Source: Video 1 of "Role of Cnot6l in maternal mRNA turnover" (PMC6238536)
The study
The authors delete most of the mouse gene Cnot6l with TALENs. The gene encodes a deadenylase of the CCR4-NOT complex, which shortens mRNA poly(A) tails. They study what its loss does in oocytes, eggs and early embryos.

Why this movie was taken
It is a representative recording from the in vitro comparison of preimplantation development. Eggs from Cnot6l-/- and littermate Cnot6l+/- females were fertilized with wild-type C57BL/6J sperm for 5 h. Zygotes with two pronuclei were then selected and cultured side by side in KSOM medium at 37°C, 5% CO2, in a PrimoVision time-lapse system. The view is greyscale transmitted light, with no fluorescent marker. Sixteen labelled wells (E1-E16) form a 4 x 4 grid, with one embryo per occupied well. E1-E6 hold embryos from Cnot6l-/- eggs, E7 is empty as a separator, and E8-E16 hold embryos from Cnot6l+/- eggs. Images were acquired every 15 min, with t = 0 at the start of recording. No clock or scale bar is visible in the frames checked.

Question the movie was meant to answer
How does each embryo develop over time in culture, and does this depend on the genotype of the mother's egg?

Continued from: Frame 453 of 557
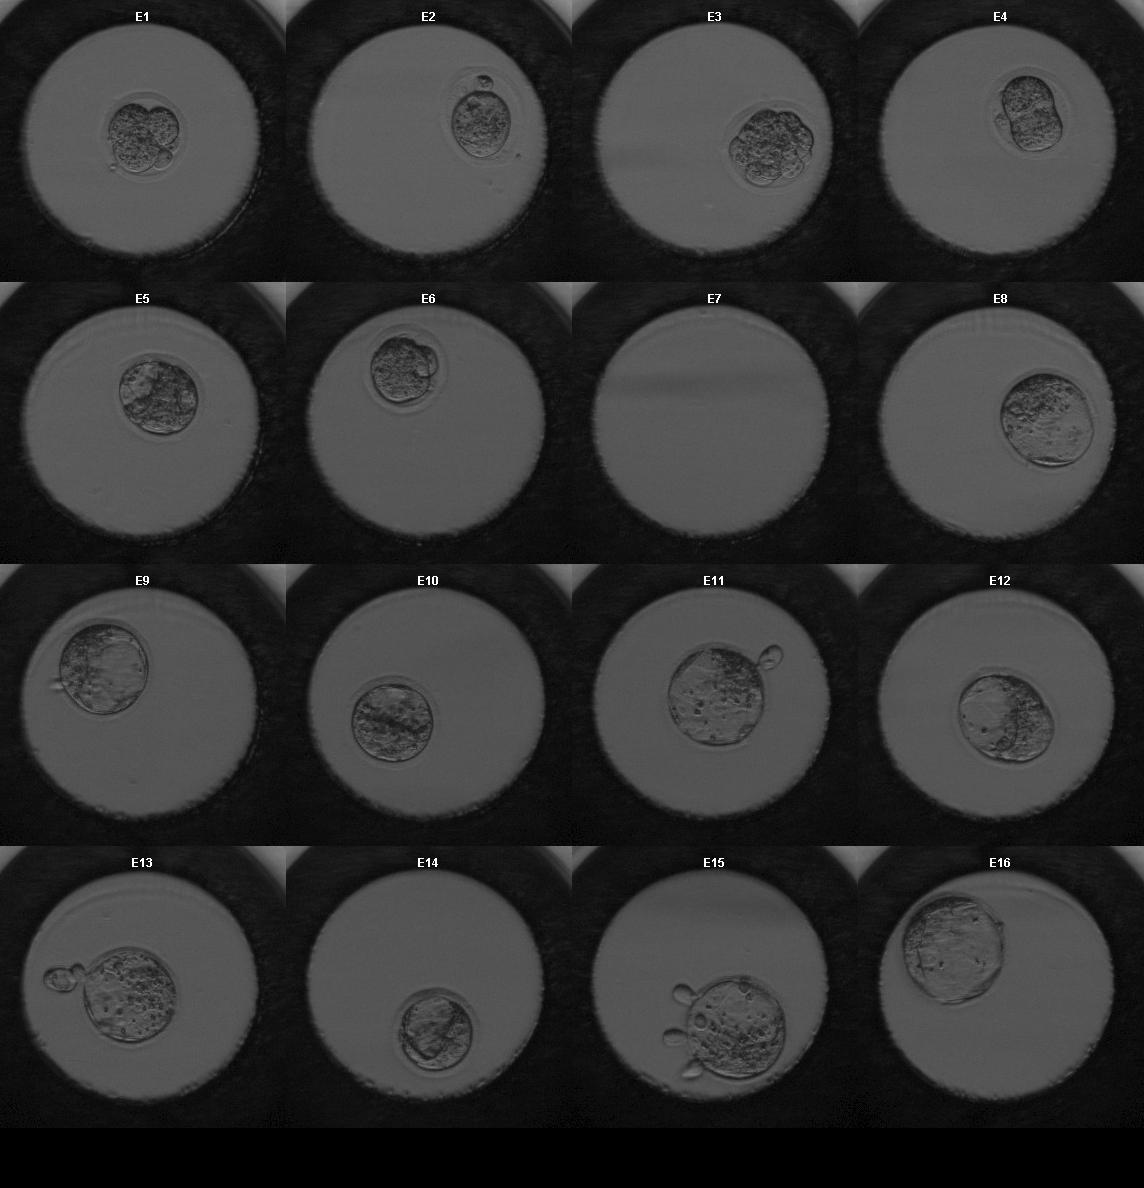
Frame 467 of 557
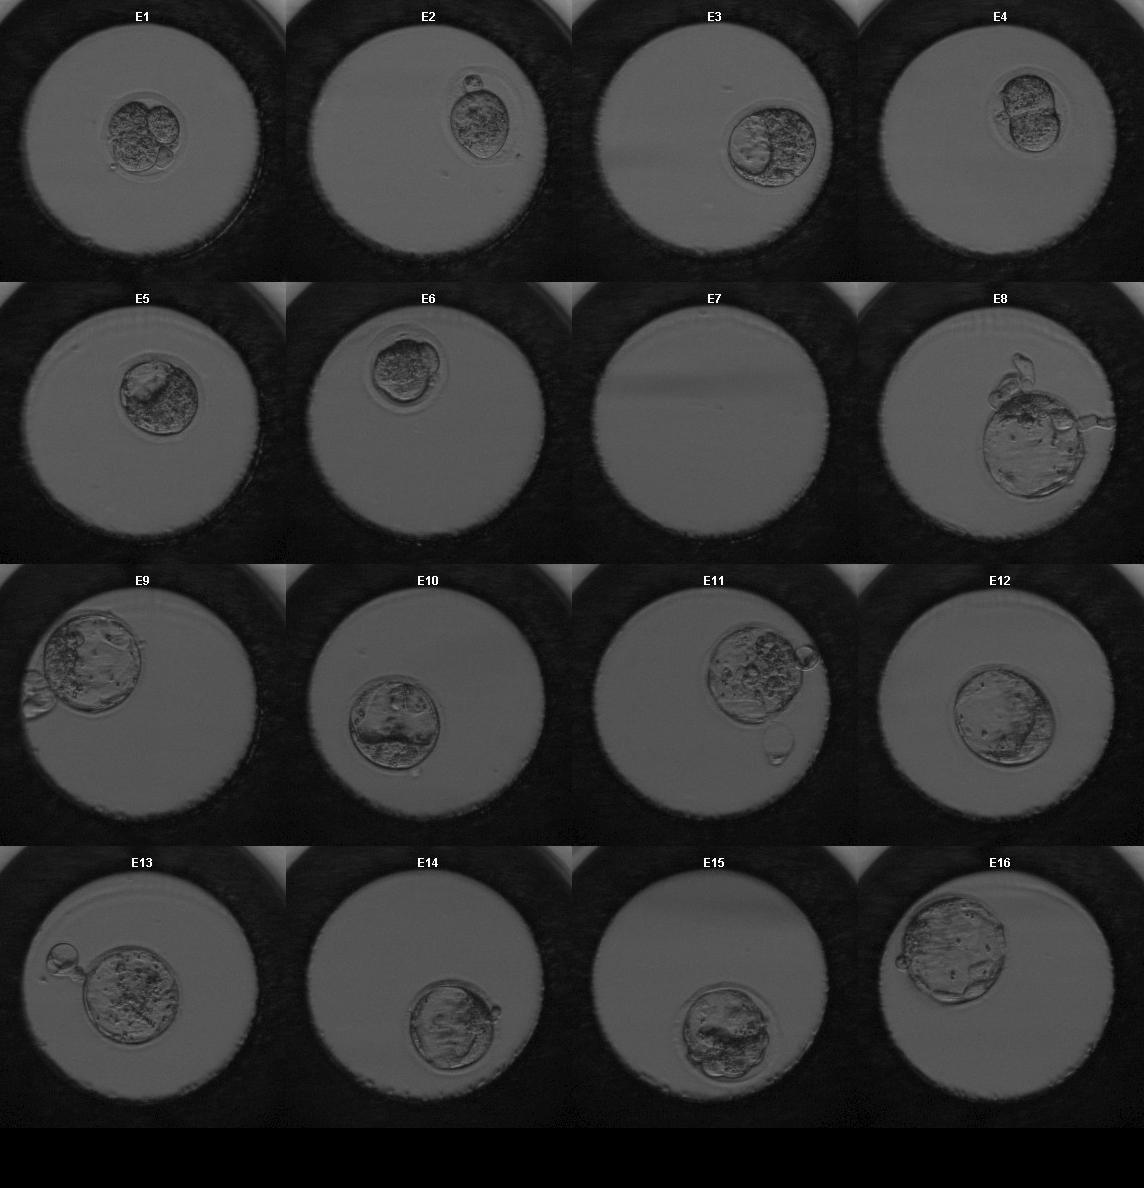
Blastocyst fluid is being both pumped in and lost. E15 collapses within a single 15 min interval at about 115.6 h, shrinking away from its zona as its outer lobes disappear. A sudden leak through trophectoderm junctions, perhaps aided by contraction, could release cavity fluid faster than ion pumping replaces it. That the lobes withdraw with the collapse strengthens the case that they were herniated trophectoderm continuous with the embryo. E11 also contracts by 116.5 h, leaving a thin-walled lobe outside, nearly or wholly detached.

Other Cnot6l+/- embryos keep expanding. E8 puts out lobes from about 114.3 h, E9's lobe enlarges, and small ones appear on E14 and E16. E10's recent cavity enlarges above a dense cap of cells, probably inner cell mass.

Among embryos from Cnot6l-/- eggs, E3 opens a cavity at about 114.3 h that is large by 116 h, joining E5, whose cavity shrinks near 115 h and recovers by about 116 h. Maternal CNOT6L is therefore not essential for cavitation, though both embryos lag the leaders and reach it close to the slowest controls. E1, E4 and E6 do not advance, and E2 remains uncleaved.

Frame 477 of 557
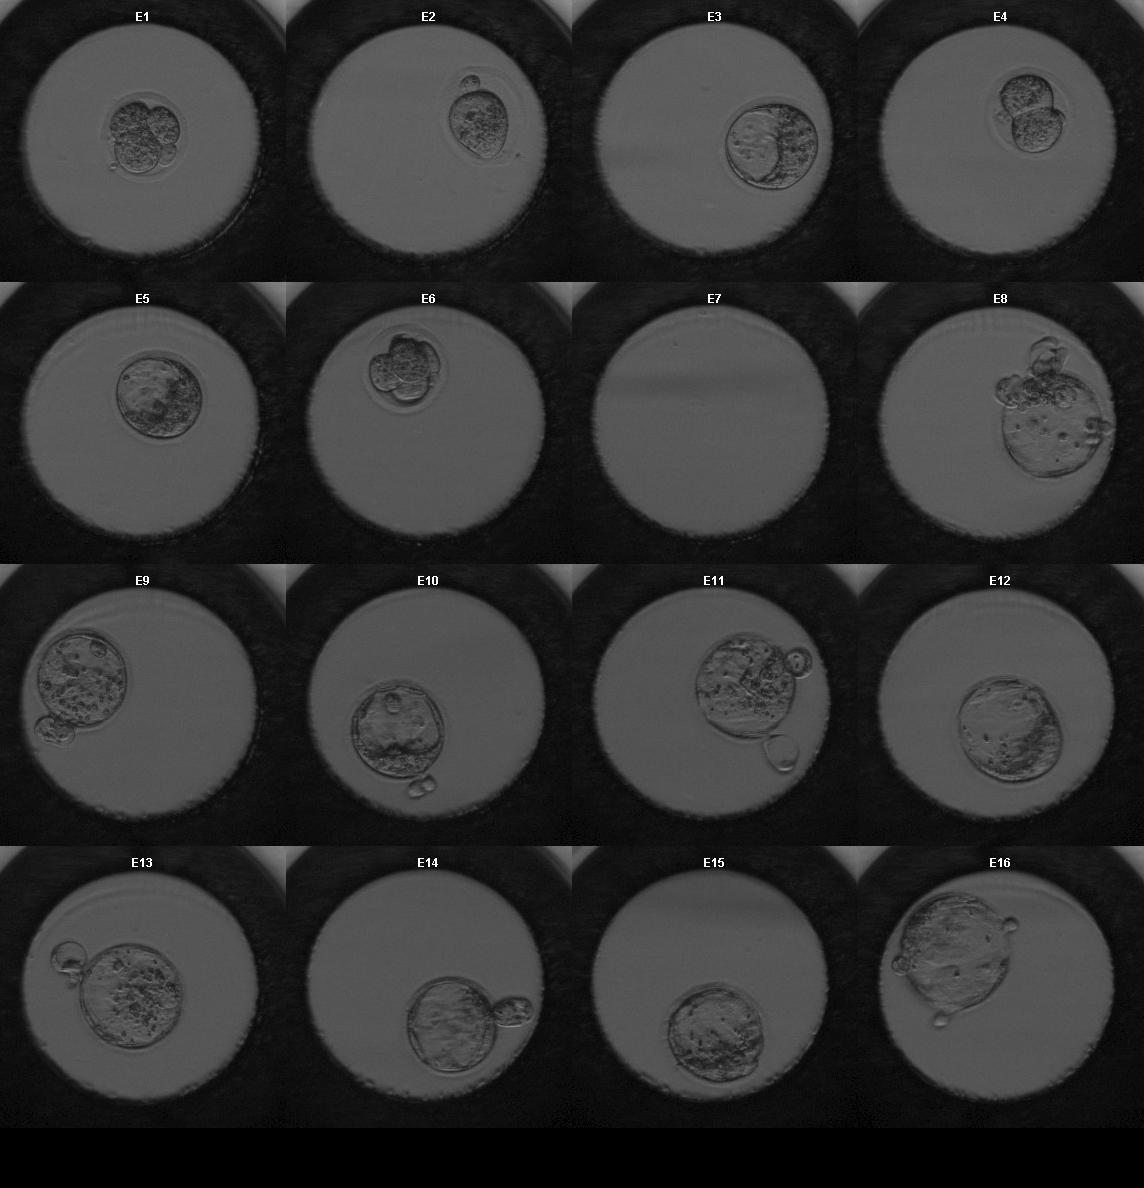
The collapsed blastocysts are refilling, so their trophectoderm has resealed and ion-driven fluid entry again exceeds leakage. E15 stays lobed and shrunken until about 118 h, then fills its zona by 119 h. E11 also swells. Its outer lobe, a partly deflated crescent at 117 h, is a round vesicle by about 117.8 h, which makes my "wholly detached" reading less likely, though isolated trophectoderm could refill alone. E9 shrinks slightly inside its zona at about 117 h, and its lobe follows by 117.8 h, probably through a modest leak.

Elsewhere, pressure probably forces more cells through zona openings: lobes grow on E14, E10 and E16, and E8's cells bunch outside while its thin side chain shortens to a stub.

Among embryos from Cnot6l-/- eggs, E3 and E5 keep expanding, with E5's cavity now unmistakable. E6 separates into several rounded lobes between 117 and 118.5 h, probably another late division or blastomeres losing contact. E4 becomes less flattened and more lobed, without certain cleavage, while E1 and E2 barely change. The maternal group therefore remains split between delayed blastocysts and embryos that have stalled or only cleaved late.

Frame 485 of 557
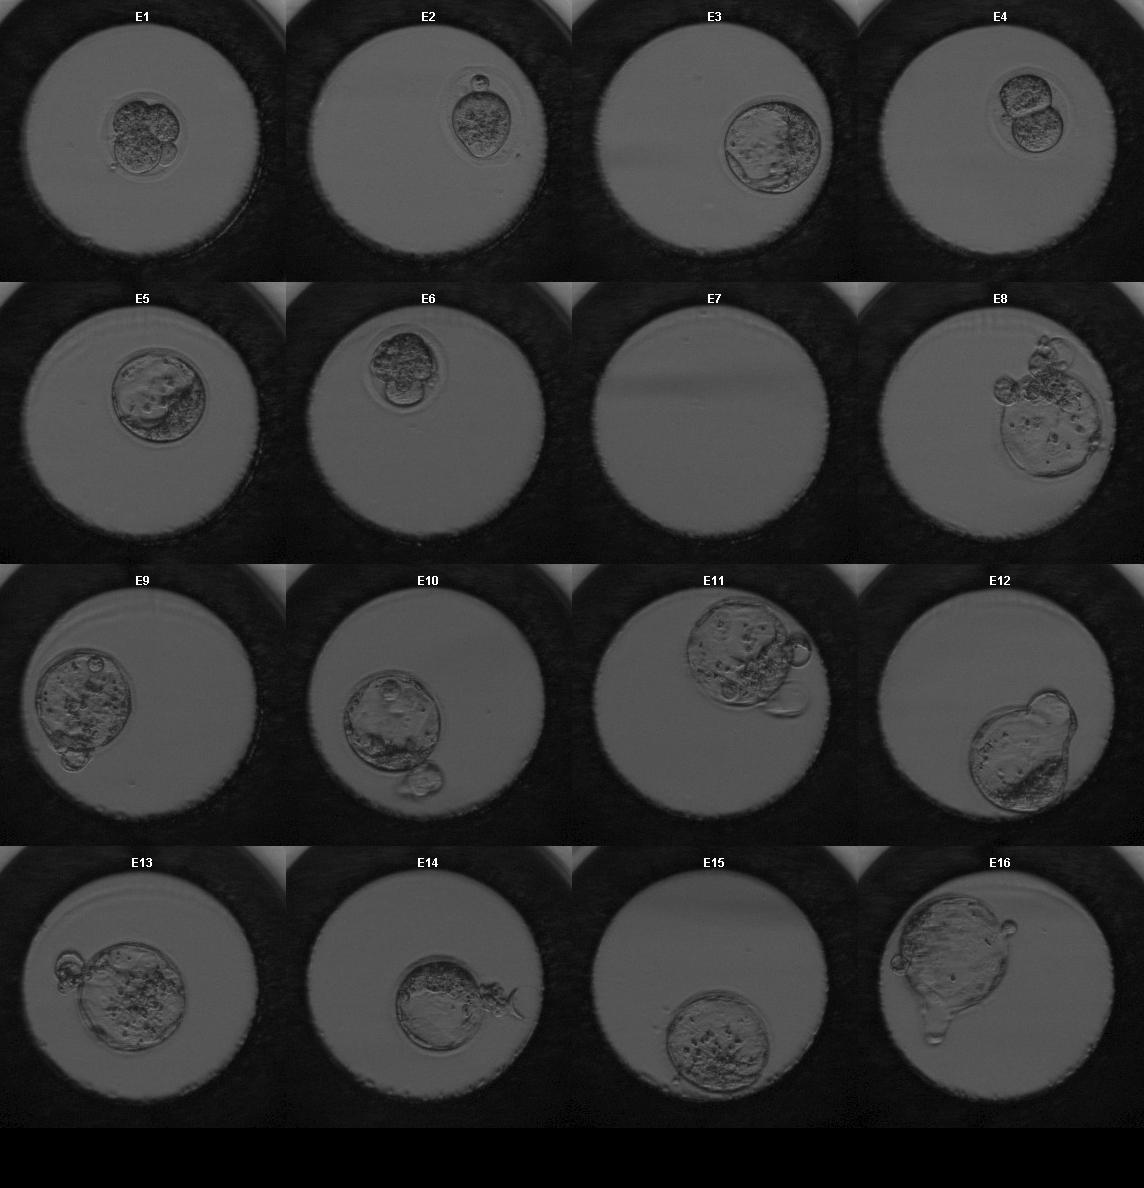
Blastocyst pressure is now driving trophectoderm out of E12 for the first time. Its smooth outline becomes pointed by about 120.3 h, and within half an hour a broad lobe bulges through a narrow neck. A zona that had resisted expansion probably gave way locally. The dense cells, probably inner cell mass, lie well away from the exit, so mural trophectoderm seems to lead. E10's lobe and E16's lower process also enlarge.

Herniated trophectoderm elsewhere does not hold its fluid steadily. E11's thin-walled vesicle flattens to a sheet by 120 h, then partly refills, while E14's lobe shrivels, re-extends by about 120.3 h and crumples into spiky folds. Both blastocysts stay round, so leakage or contraction appears largely confined to the lobes.

Among embryos from Cnot6l-/- eggs, E3 and E5 keep expanding inside intact-looking zonae, behind their hatching counterparts. E6's lobes draw together again, suggesting changing contact more than clean division. E4 returns to two rounded cells, supporting reversible adhesion without cleavage. E1 and E2 do not advance.

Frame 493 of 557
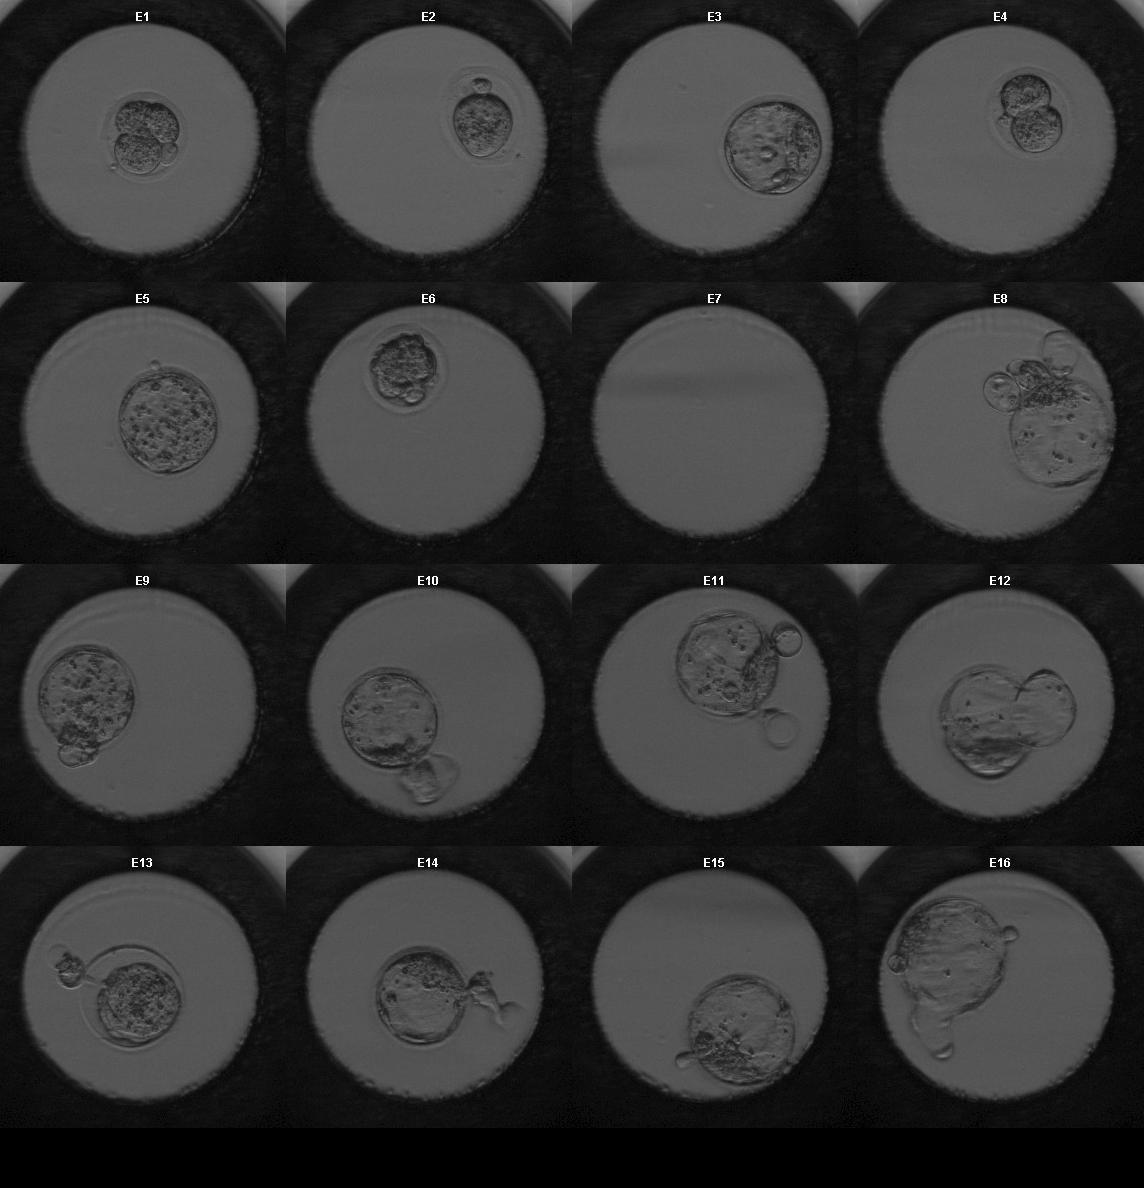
Trophectoderm is moving out of E12 steadily. Its lobe widens from a narrow-necked bulge at 121 h to a large part of the blastocyst by 123 h, while the dense, probable inner cell mass stays inside the zona, so mural trophectoderm still leads.

E13 loses its cavity fluid abruptly between about 122.3 and 122.8 h and shrinks away from the zona. A thin strand still links it through the zona to the outside cells, which makes the earlier alternative of extruded cells unlikely. E11's body also shrinks modestly as its side lobe swells and its flattened vesicle becomes round, perhaps because cavity fluid shifts into the lobes. E8's lobes inflate, E10's and E16's processes extend, and E15 regains a small lobe after its earlier collapse.

Among embryos from Cnot6l-/- eggs, E5 appears to roll over and expand, thinning its zona; a small knob outside could be first herniation or debris. E3 stays enclosed. E6 grows more irregular, E4's cells press closer, and E1 and E2 do not advance.

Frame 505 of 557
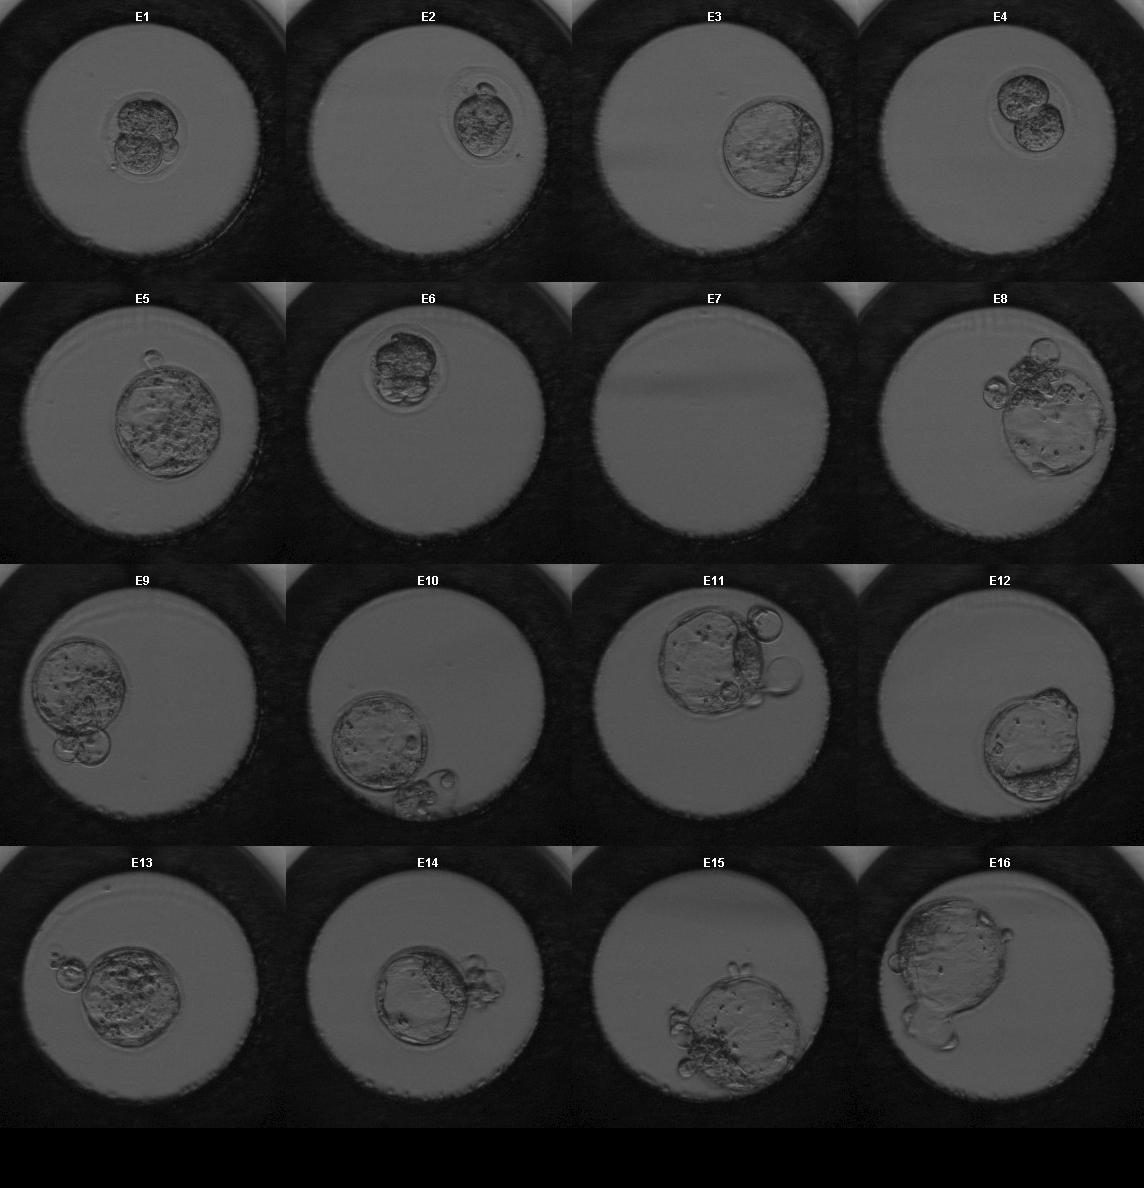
Hatching proves reversible in E12. Between about 123.5 and 124 h its cavity collapses, pulling most of the large outside lobe back, so my "steadily" described only a phase. By 124.5 h ion-driven refilling has restored a large cavity, and a blunt tip bulges again by 126 h. A leak strained open at the narrow exit, or trophectoderm contraction, could explain the sudden loss.

E13 recovers more slowly, refilling its zona by about 126 h, so its epithelium has resealed. E11's vesicle reinflates and is now joined to the body by a beaded stalk, further weakening the detached reading. E15 herniates at new sites, suggesting several weak points in its zona. E9's lobe becomes two rounded ones, while E10's process crumples into a cell cluster.

Among embryos from Cnot6l-/- eggs, E5's knob enlarges into a small vesicle, favouring first herniation over debris, while E3 stays enclosed. In E1 the cleft between the two sister cells fades until they share one smooth outline, by strong flattening together or by fusion after incomplete cytokinesis. E6 becomes more distinctly lobed, and E4 rounds into two cells again, without clear cleavage. E2 does not advance.

